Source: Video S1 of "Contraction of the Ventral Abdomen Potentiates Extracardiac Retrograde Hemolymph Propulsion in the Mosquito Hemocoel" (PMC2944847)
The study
The authors restrain living 4-day-old adult females with minimally invasive pinning, inject fluorescent microspheres into the thorax, and film the abdomen to study movements of the heart and of the abdominal wall, and hemolymph flow.

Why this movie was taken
It is the basic recording for viewing heart and ventral abdomen together in one animal. The mosquito is untreated apart from brief cold anaesthesia, restraint and injection. Single panel, lateral view, greyscale, on a stereo microscope with low-level fluorescence plus incandescent light. Bright spots are 2 µm microspheres carried in the hemolymph. Printed labels: dorsal up, ventral down, anterior left, posterior right. The heart is the abdominal part of the dorsal vessel, running lengthwise under the dorsal midline. The movie opens with a text card, which says real time; lateral recordings were captured at about 43 frames per second on average. No clock is visible in the frames supplied. Scale bar 500 µm.

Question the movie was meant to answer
How do the microspheres move along the heart over time, how does the ventral abdominal wall move, and is there any relation in timing between the two?

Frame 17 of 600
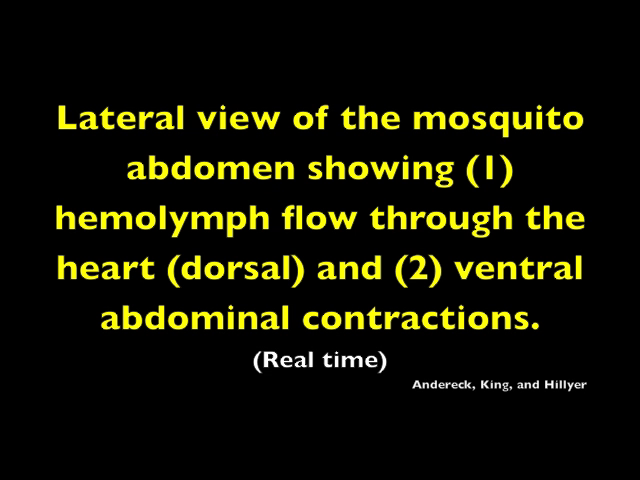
The mosquito moves hemolymph through an open circulation: the fluid bathes the organs directly in the body cavity, and a muscular dorsal vessel keeps it mixed. The abdominal part of that vessel, the heart, lies under the dorsal midline. In mosquitoes generally, hemolymph enters it through valved openings (ostia), and waves of contraction in its wall muscle push the fluid along the lumen, usually toward the head, with periodic reversals toward the abdominal tip. This flow carries nutrients, hormones, wastes and immune cells; oxygen travels mainly through the tracheae. The abdominal wall is a second possible pump, because its segmental plates are joined by flexible cuticle and body-wall muscles can squeeze the cavity and shift hemolymph outside the heart.

The 2 µm microspheres should act as passive tracers, so their direction and stepwise motion report flow in the heart, while the ventral outline reports wall contraction. Filming both in one animal tests whether the two pumps are timed together or run independently, perhaps according to heartbeat direction.

The animal's present state is unknown: only the title card is showing, so neither flow direction nor wall movement can be read yet. The card does promise ventral contractions, but their timing remains to be seen.

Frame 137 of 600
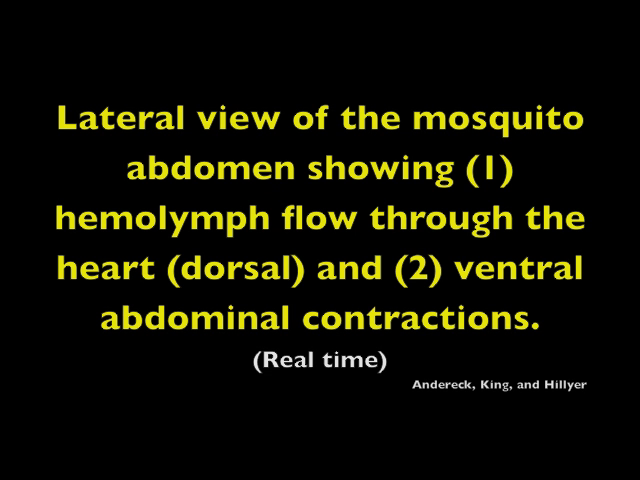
The mosquito has still not come into view, so this interval tells us nothing about its heart or abdominal wall; the title card is only starting to fade. Neither pump should be read as resting during this time, because the animal is simply not being shown.

When the abdomen appears, the heart and the wall will need separate readings. Microspheres advancing in repeated steps under the dorsal midline would point to contraction waves driving hemolymph along the heart, and the direction of those steps would give the direction of the beat. Inward movement of the ventral outline would point to body-wall muscles squeezing the open cavity. A link between the two would require wall strokes to fall repeatedly at the same phase of the heartbeat, or to cluster with one flow direction; a single coincidence would not be enough.

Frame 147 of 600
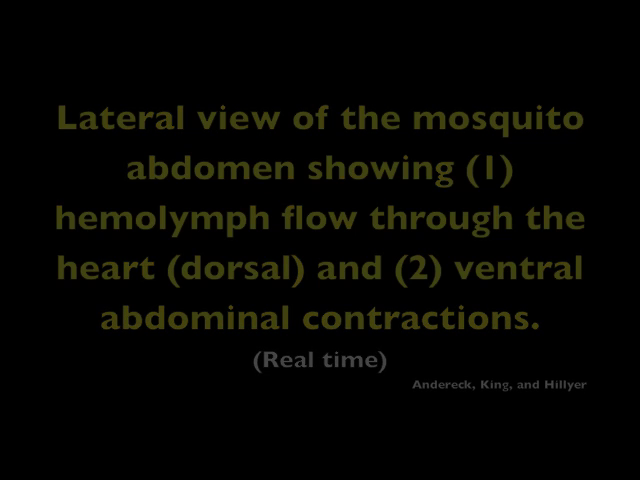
The mosquito's heart and abdominal wall still cannot be read, because the title card is only fading out and no part of the abdomen has appeared. The dimming is a video transition, so it says nothing about heartbeat, hemolymph flow or microsphere signal.

One point will matter once the animal is shown. The first visible moment will catch the heart at an arbitrary point in its cycle, and probably partway through a run of beats in one direction, since mosquito hearts in general alternate between headward and tailward runs. The flow direction seen first should therefore not be taken as the animal's usual or starting state. Likewise, a quiet ventral wall at first would not mean that the wall is inactive, because body-wall strokes could be intermittent.

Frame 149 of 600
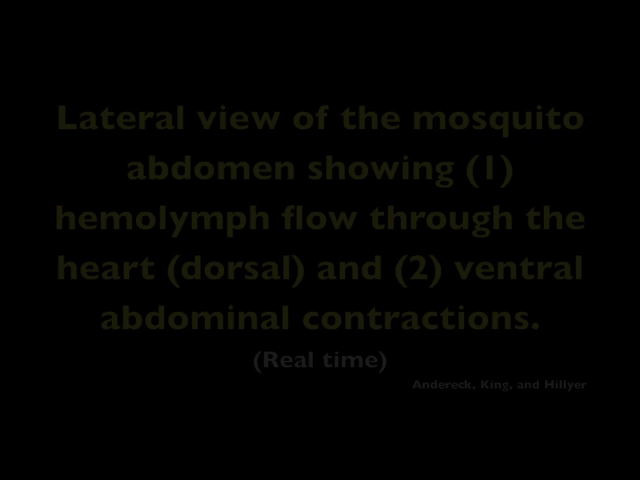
The mosquito's circulation remains unobserved over this interval: the title card has faded almost to black, and even when brightened the frame shows only lettering, with no abdomen, heart or microspheres behind it. Heartbeat, flow direction and wall movement are therefore all still unknown, and the question of their timing is untouched.

One correction to the note at frame 137: it said there that flow direction would give the direction of the beat, but that holds only for microspheres carried inside the heart lumen. Microspheres in the open cavity outside the heart could be shifted by the gut or by a body-wall squeeze, and others may be stuck to tissue, since insect blood cells and pericardial cells in general take up particles. When the abdomen appears, only spots travelling along the dorsal midline should be used to read the heart.

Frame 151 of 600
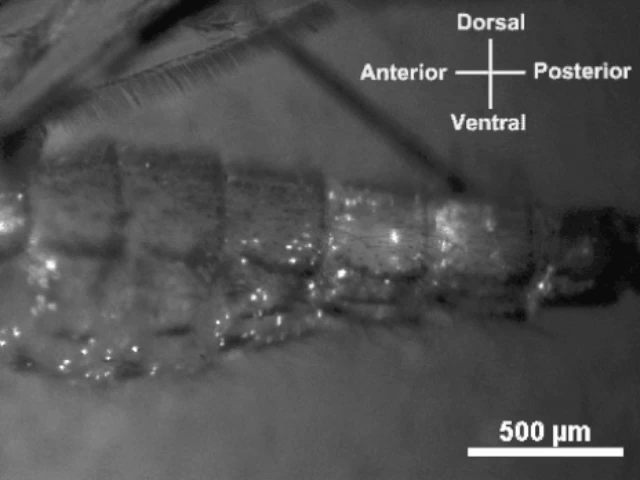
The mosquito's circulation has already carried the tracer through the body. Microspheres injected into the thorax now lie along most of the abdomen, including near its tip, so hemolymph must have travelled the length of the open cavity before filming began. This first view cannot say which pump moved them, and the injection pressure itself may have helped.

Most microspheres lie outside the heart, along the flanks and ventral margin, with brighter patches in the posterior segments. Some are probably held by hemocytes or other tissue, or resting in slow pockets of hemolymph. Only a few lie near the dorsal midline, where movement could report heart flow.

The body wall shows how a ventral stroke could work: stiff dorsal plates overlie softer flanks, and the anterior ventral wall bulges outward. That outline is a baseline for now. A single view of the animal shows neither heartbeat, flow direction nor wall stroke, so their timing remains open.

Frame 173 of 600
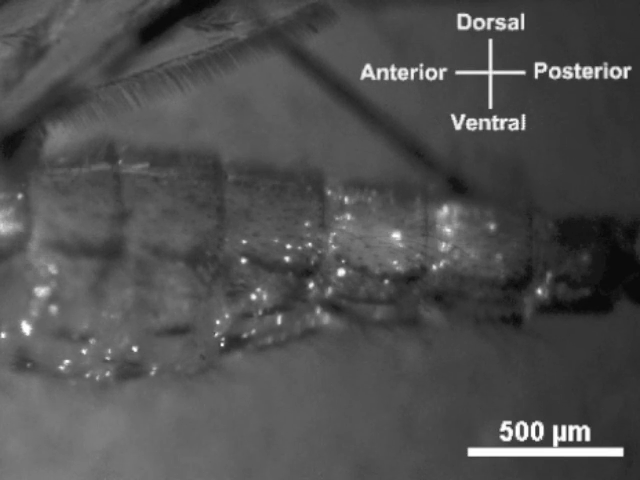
The heart is pumping hemolymph toward the head, and the abdominal wall is stroking at the same time. Three sphere-laden pulses (near frames 155, 163 and 172) enter the third visible segment first and fill the foremost about 3 frames later, the order expected of contraction waves travelling headward. The near-empty gaps between them probably mark relaxation and refilling.

The rear of the abdomen dips ventrally by roughly 20 µm and recovers, peaking near frame 156 and again at 172. As it dips, the ventral side between the anterior bulge and the rear segments shortens by about 5–7 µm while the dorsal side lengthens slightly, so ventral body-wall muscle is probably contracting and curling the abdomen. The pin shaft stays still, which argues against whole-body rocking. The anterior bulge barely changes, so the stroke is strongest toward the rear. Two strokes against three heartbeats already argue against one stroke per beat.

In the open cavity of the anterior flank, sphere clumps travel some 80 µm ventrally and forward, much more slowly than spheres in the heart. One correction to the frame 151 note: two spots near the dorsal midline stay put while streaks pass, so they are probably stuck to tissue and cannot report flow.

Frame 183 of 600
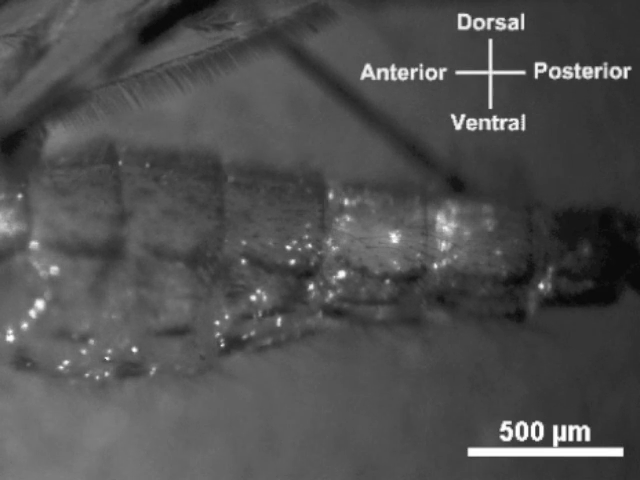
The heart sends another contraction wave toward the head, carrying a discrete packet of hemolymph. After the anterior streaks clear, new ones appear in the third visible segment near frame 178, then in the next segment forward, and finally in the foremost visible segment by about 182. The gap since the previous packet is some 8–9 frames, so the beat is regular; the quiet phase is probably the wall relaxing and the lumen refilling. The two spots near the midline stay fixed throughout, as expected for stuck spheres.

The abdominal wall is relaxing from its stroke at frame 172: the rear of the abdomen rises about 20 µm back to its resting position by 180 and holds there. This heartbeat therefore falls between two wall positions of activity and is not accompanied by a stroke of its own, so the wall works at a slower rhythm than the heart.

In the anterior flank, the lower clumps move about 50 µm ventrally and forward during this relaxation, while those above advance less. The stroke does not push them most as it peaks; they advance as the wall lets go, perhaps because hemolymph redistributes in the open cavity then. Tissue probably retains some spheres, which would explain the uneven movement.

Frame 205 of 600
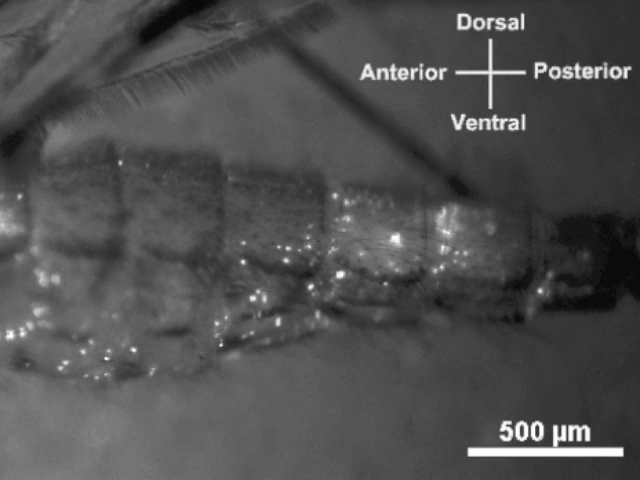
The abdominal wall makes a third stroke and begins a fourth, while the heart keeps pumping headward. The rear of the abdomen dips ventrally by nearly 30 µm to a peak near frame 190, recovers by 198 and is dipping again at 205. Ventral distance along the abdomen shortens by about 6 µm at the peak as the dorsal side lengthens slightly, which fits contraction of ventral body-wall muscle; the pin shaft stays still, so rocking against the restraint is unlikely. The anterior ventral bulge hardly changes, so the stroke is a curling of the rear rather than an indrawing of the bulge.

Two faint packets run from the third visible segment to the foremost, near frames 186–189 and 194–198. Beats come about every 8–9 frames and strokes about every 16–18, so the wall strokes roughly once for every two heartbeats.

In the anterior flank, the chain of clumps keeps sliding ventrally and forward, bunching at the front of the visible abdomen, while spheres along the ventral margin barely move. A body-wall pump shifting fluid through the open cavity would do this, although gut movement could contribute. Behind the bright posterior patch a few spheres appear and linger; their route is unresolved.

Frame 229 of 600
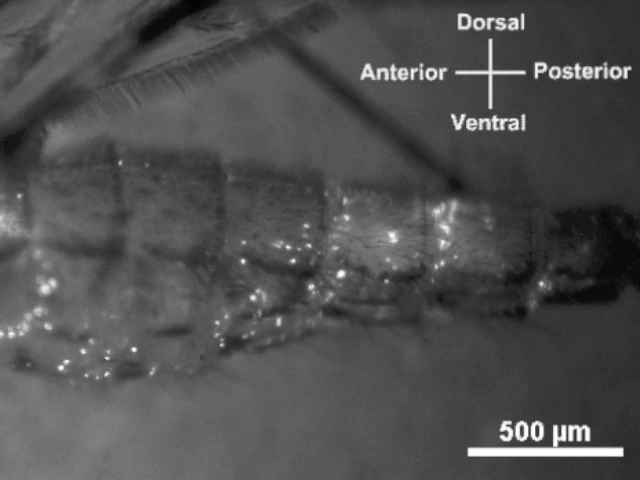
The heart reverses. After the last headward packet, the midline is empty until frame 211, when a streak fills the foremost segments first and passes into the segments behind over about 3 frames. Fainter packets near 222 and from 229 start at the front too, so hemolymph in the heart now flows toward the tail. Adult Anopheles hearts are known to alternate in this way, with tailward flow entering at the thorax–abdomen junction and leaving near the abdominal tip [PMC6121077].

The wall stops stroking at the same transition. A last stroke dips the rear to a peak at 208, just before the first tailward packet, and the rear then sinks back dorsally by almost 40 µm to its resting level by 229 with no further dip. The pin shaft does not move with it, so this is probably body-wall muscle relaxing.

Flow in the open cavity stops as well. The anterior flank clumps, which had moved steadily, halt within about 5 frames of the last stroke and then only tremble in place. Loss of the wall strokes could explain the halt, but the heart's changed direction coincides with it, so the two cannot be separated here.

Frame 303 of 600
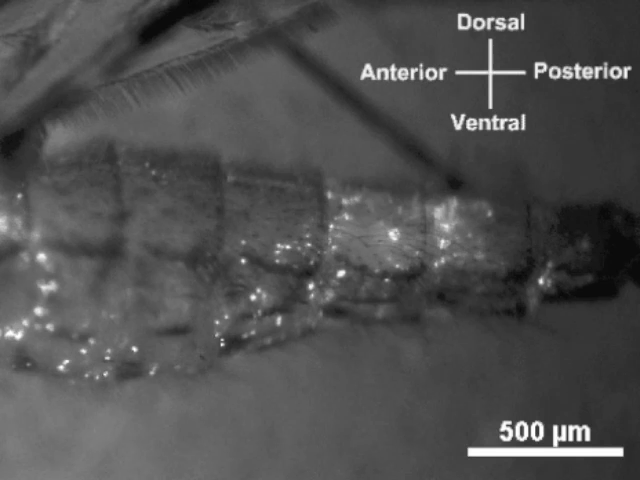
The heart runs tailward, pauses, and then turns headward again. Packets near frames 231, 241, 251 and 261 start in the foremost visible segment and pass backward, about 10 frames apart, slower than the earlier headward beats. The midline is then quiet until about 279, and the packets that follow (near 282, 290 and 298, with the next streak entering from the rear at 303) start in the third segment and pass forward. The quiet gap is probably the interval in which the wave's starting point shifts from the front of the heart to the rear.

The ventral wall makes no stroke throughout, neither during the tailward beats nor during these first headward ones. Headward beating alone is therefore not enough to bring the wall strokes with it.

The open cavity is nearly still too: the anterior flank clumps hold their places while the heart runs tailward, and only begin to creep by a few micrometres per beat once it beats headward.

In the second visible segment, a sphere arrives with the tailward packet at 241 and then stays, so something at the vessel catches it. The older spot at the segment boundary dims and brightens as packets pass but does not move away.

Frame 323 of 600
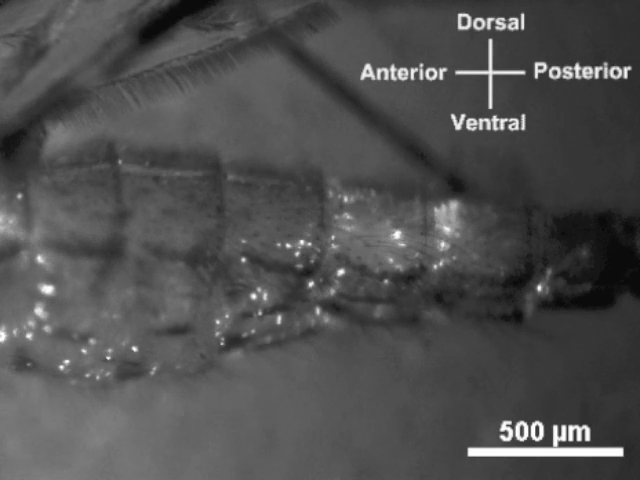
The heart pumps headward in regular beats, and toward the end the abdominal wall joins in. Packets reach the foremost segments near frames 307, 315 and 323, each having entered the third visible segment about 3 frames earlier; between them the lumen empties to faint specks. The sphere that lodged in the second segment during the tailward run disappears as the headward packet of 313 sweeps past, so it was probably dislodged into the stream.

The rear of the abdomen starts to dip at about frame 319 and lies roughly 25 µm more ventral by 323, with the ventral side shortening by about 7 µm. This is the first wall stroke of this headward run, and about five headward beats preceded it, so the wall starts later than the heart's reversal.

In the anterior flank, the bunched clumps begin to slip forward past the edge of the view at about 312, some 5–10 frames before the stroke is detectable. Flow in the open cavity thus resumes near the start of wall activity but slightly ahead of it; gut movement or a slight build-up of wall tension may contribute.

Small spheres behind the bright posterior patch come and go, and could be shifting in depth.

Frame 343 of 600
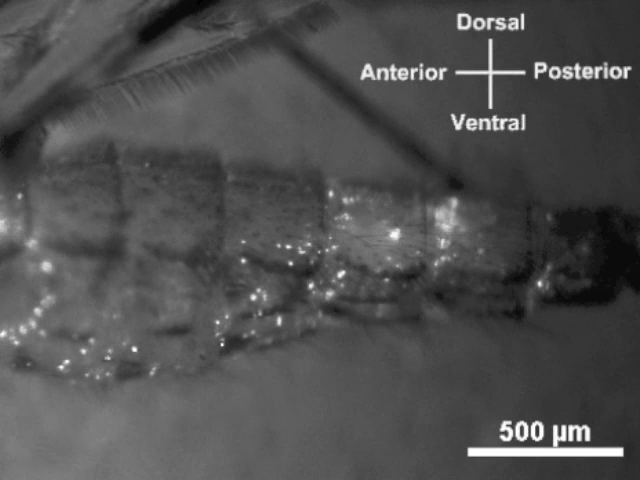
The heart keeps pumping headward while the abdominal wall strokes. Packets enter the third visible segment near frames 329 and 337 and reach the foremost by about 331 and 339, so flow has not changed direction; the specks between them fit spheres slowing while the wall relaxes.

The stroke that peaked near 323–324 relaxes by 331, and the rear of the abdomen then dips again by about 25 µm to a peak near 340. The ventral side shortens by about 6 µm as the rear dips, as expected if ventral body-wall muscle curls the abdomen, while the anterior bulge holds its outline. Strokes about 16 frames apart against beats about 8 frames apart put the wall at roughly half the heart's rhythm.

In the anterior flank, clumps move some 70 µm ventrally and forward, fastest while the wall relaxes between strokes and almost stopping at each peak. The stepwise advance in time with the wall suggests that the strokes move hemolymph through the open cavity, although gut tissue displaced by the strokes could push the spheres too.

Small spheres behind the posterior patch come and go, and the patch loses sharpness as the rear dips, so some of these changes probably come from tissue shifting in depth.

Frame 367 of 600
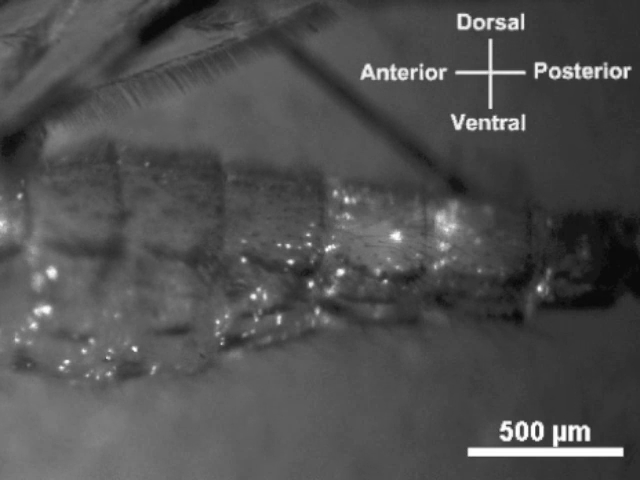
The abdominal wall now strokes steadily while the heart pumps headward. The rear of the abdomen dips about 25 µm to a peak near frame 355, recovers by 363 and is dipping again at 367. The bright posterior patch turns diffuse as the rear dips and sharpens as it recovers, so its alternation follows the wall stroke rather than the heartbeat, probably because the stroke tilts tissue in depth.

Under the dorsal midline, packets travel from the third visible segment to the foremost near frames 345–349 and 352–358. A third, very faint one probably follows around 362–366, so that beat either carried few spheres or was weak. All run headward. Beats come about every 8–9 frames, so there is still roughly one stroke for two beats.

Transport in the anterior flank continues in steps: the chain slides ventrally, most of its leading clumps pass forward out of view, and new ones follow from the dorsal end. The ventral bulge holds its outline, so the stroke acts mainly by flexing the rear segments.

One correction: the new spot near the tip at frame 343 persists and moves with the tip, so it is probably a retained sphere.

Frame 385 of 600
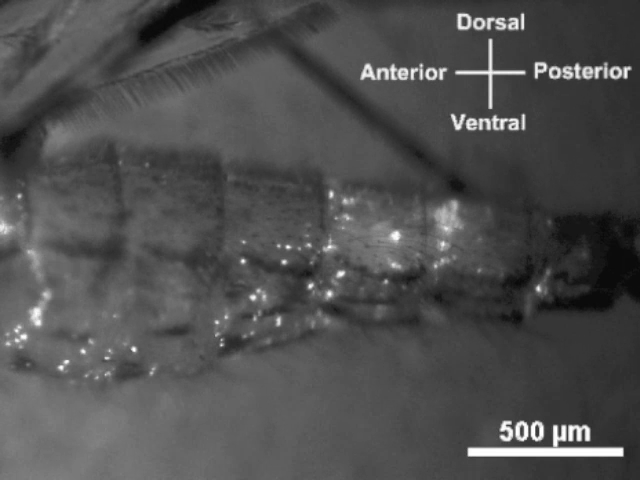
Hemolymph in the anterior flank flows along a narrow, fairly fixed path, since spheres follow one another along a curved line from the segment boundary toward the ventral and anterior side. The upper clump advances to join the one ahead, while faint spheres fill in behind until the chain is nearly continuous. Fat body, gut and body wall could bound such a channel, but none can be identified here. One correction: some earlier "clumps" are partly defocused groups, since soft discs resolve into separate points at the ventral end, probably as spheres near the focal plane.

The abdominal wall strokes twice in this time: the rear dips by about 20–25 µm near frame 369, recovers by 376 and dips again near 384, with the ventral side shortening by about 6 µm each time. The flank spheres move while these strokes recur, so the wall may be driving the flow.

The heart keeps pumping headward. One packet passes from the third visible segment to the foremost near 369–375, the next near 377–382, and a streak then enters at the rear for another. The reappearance of streaks farther back is therefore the next headward packet, not a reversal.

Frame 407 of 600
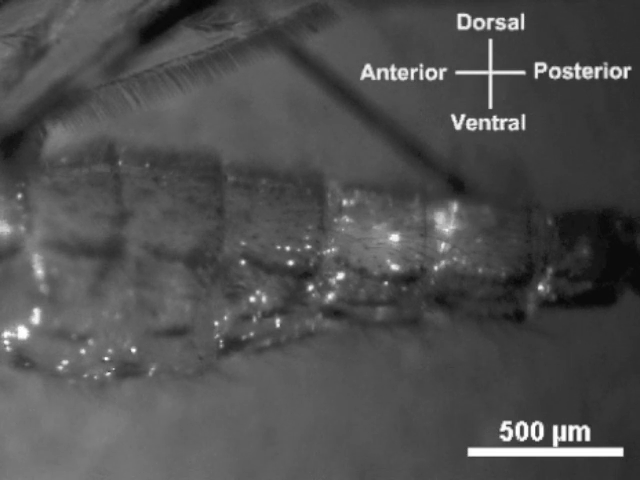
The heart and the abdominal wall keep working together, the heart at about twice the wall's rhythm. Three packets run from the third visible segment to the foremost, reaching it near frames 389, 398 and 406; each time streaks reappear farther back they mark the next headward packet, so direction is not in doubt. The rear of the abdomen relaxes from the stroke of 384 and then dips by about 23 µm to a peak near 399, and recovers only partly by 407. One stroke thus falls among three beats. The ventral side shortens by about 5–6 µm at the peak, while the anterior bulge keeps its outline.

In the anterior flank, the two lower clumps advance together along the curved path toward the ventral and anterior side, and the leading one merges with spheres at the front of the view. The streak near the segment boundary lags, so a gap opens behind them, and the near-continuous chain of frame 385 was a brief bunching. Spheres on the nearby ventral margin stay put, so the margin itself is not carrying the clumps. Hemolymph shifted by the wall strokes is the likeliest carrier, though gut movement could still push them.

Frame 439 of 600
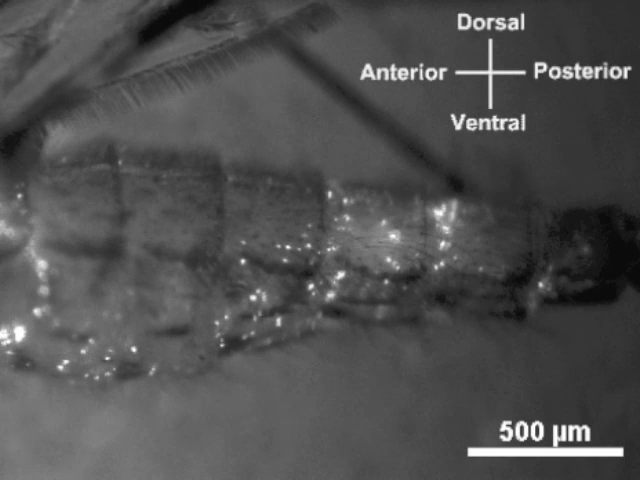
The heart makes its last headward beat and then reverses. A strong packet runs from the third visible segment to the foremost near frames 411–415, and the midline then falls quiet for about 15 frames. A very faint packet at 430–433 starts at the front and fades backward, and by 439 a clearer streak spans the foremost segments with nothing having come from behind, so flow is now probably tailward.

The abdominal wall stops at the same transition. One more stroke dips the rear of the abdomen by about 25 µm to a peak near 415, together with that last headward packet, and the rear then settles slowly back dorsally without dipping again.

Flow in the open cavity stops too. In the anterior flank, most of the lower clumps reach the bright group at the front of the view by about 420, and from then on the spheres hold their places, while a faint trail fills in at the segment boundary. A halt that follows the last stroke so closely, along the whole path at once, fits loss of the wall's drive better than a local narrow spot, although the heart's reversal comes soon after and could contribute.

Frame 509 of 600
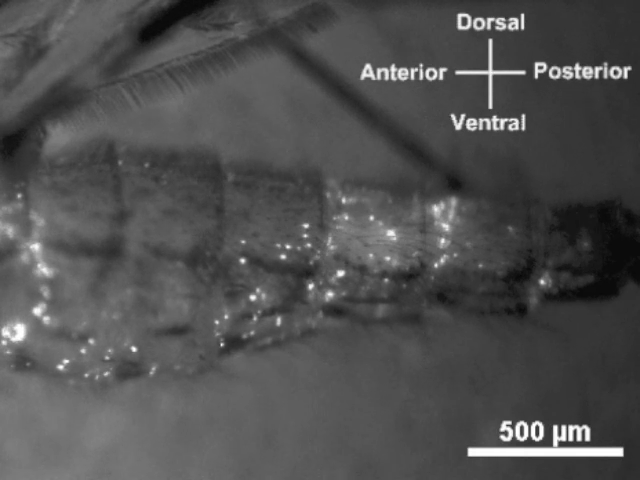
The heart pumps hemolymph tailward for this whole run. Packets near frames 439, 448, 460, 470, 483, 493 and 504 start in the foremost visible segments and reach the third about 3–4 frames later; the streak in the third segment late on is the tail of the last of these. They come about 10–11 frames apart, slower than the headward beats, and the midline is quiet after 508, perhaps ahead of another reversal.

The abdominal wall rests. The rear rises slowly by about 10–15 µm without a single stroke, so seven tailward beats pass with no wall contraction.

The open cavity is nearly still. In the anterior flank, the front group and the clumps behind it hold essentially the same positions for some 70 frames, while a few spheres gather near the segment boundary and lengthen the chain dorsally. With both the strokes and the headward beat absent, nothing appears to drive this path; a blocked passage is not needed to explain the stall.

Two dorsal points at the front of the second segment never move, so they are probably stuck spheres. They lie near where ostia open and hemocytes cluster in this species [PMC6121077], but the holder cannot be identified here.

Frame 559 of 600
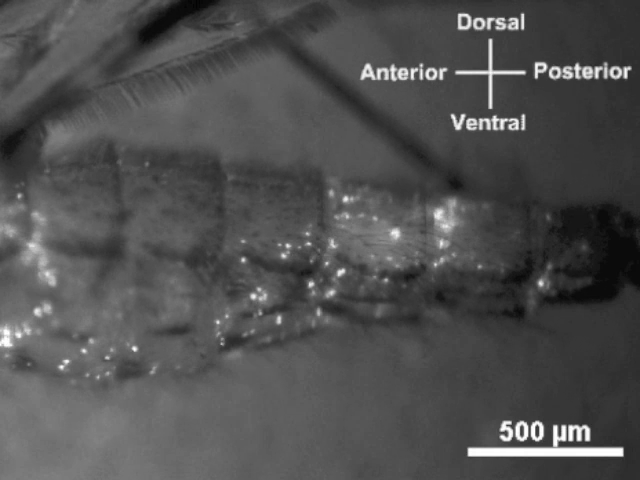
The heart turns headward again, and flow in the open cavity restarts some beats later. After the quiet midline, faint packets near frames 520–523, 528–532 and 537–540, a strong one at 545–549 and another at 553–556 all pass from the third visible segment to the foremost.

The abdominal wall stays at rest through these five headward beats. Only in the last few frames does the rear of the abdomen begin to dip ventrally, by about 10 µm so far, while the ventral margin and bulge keep their shape. A wall stroke is probably starting.

In the anterior flank, the lower clumps hardly move until about 540. From roughly 545 they loosen, slide ventrally and forward and string out toward the front group, which itself spreads toward the edge of the view; a gap opens below the upper clumps. The release comes about ten frames before the wall's dip can be seen, so a visible stroke did not start it. Headward beating had already run for over 20 frames without moving the spheres much, so it is not a sufficient cause either. A gut movement or a gradual rise in wall tension could have begun the flow.

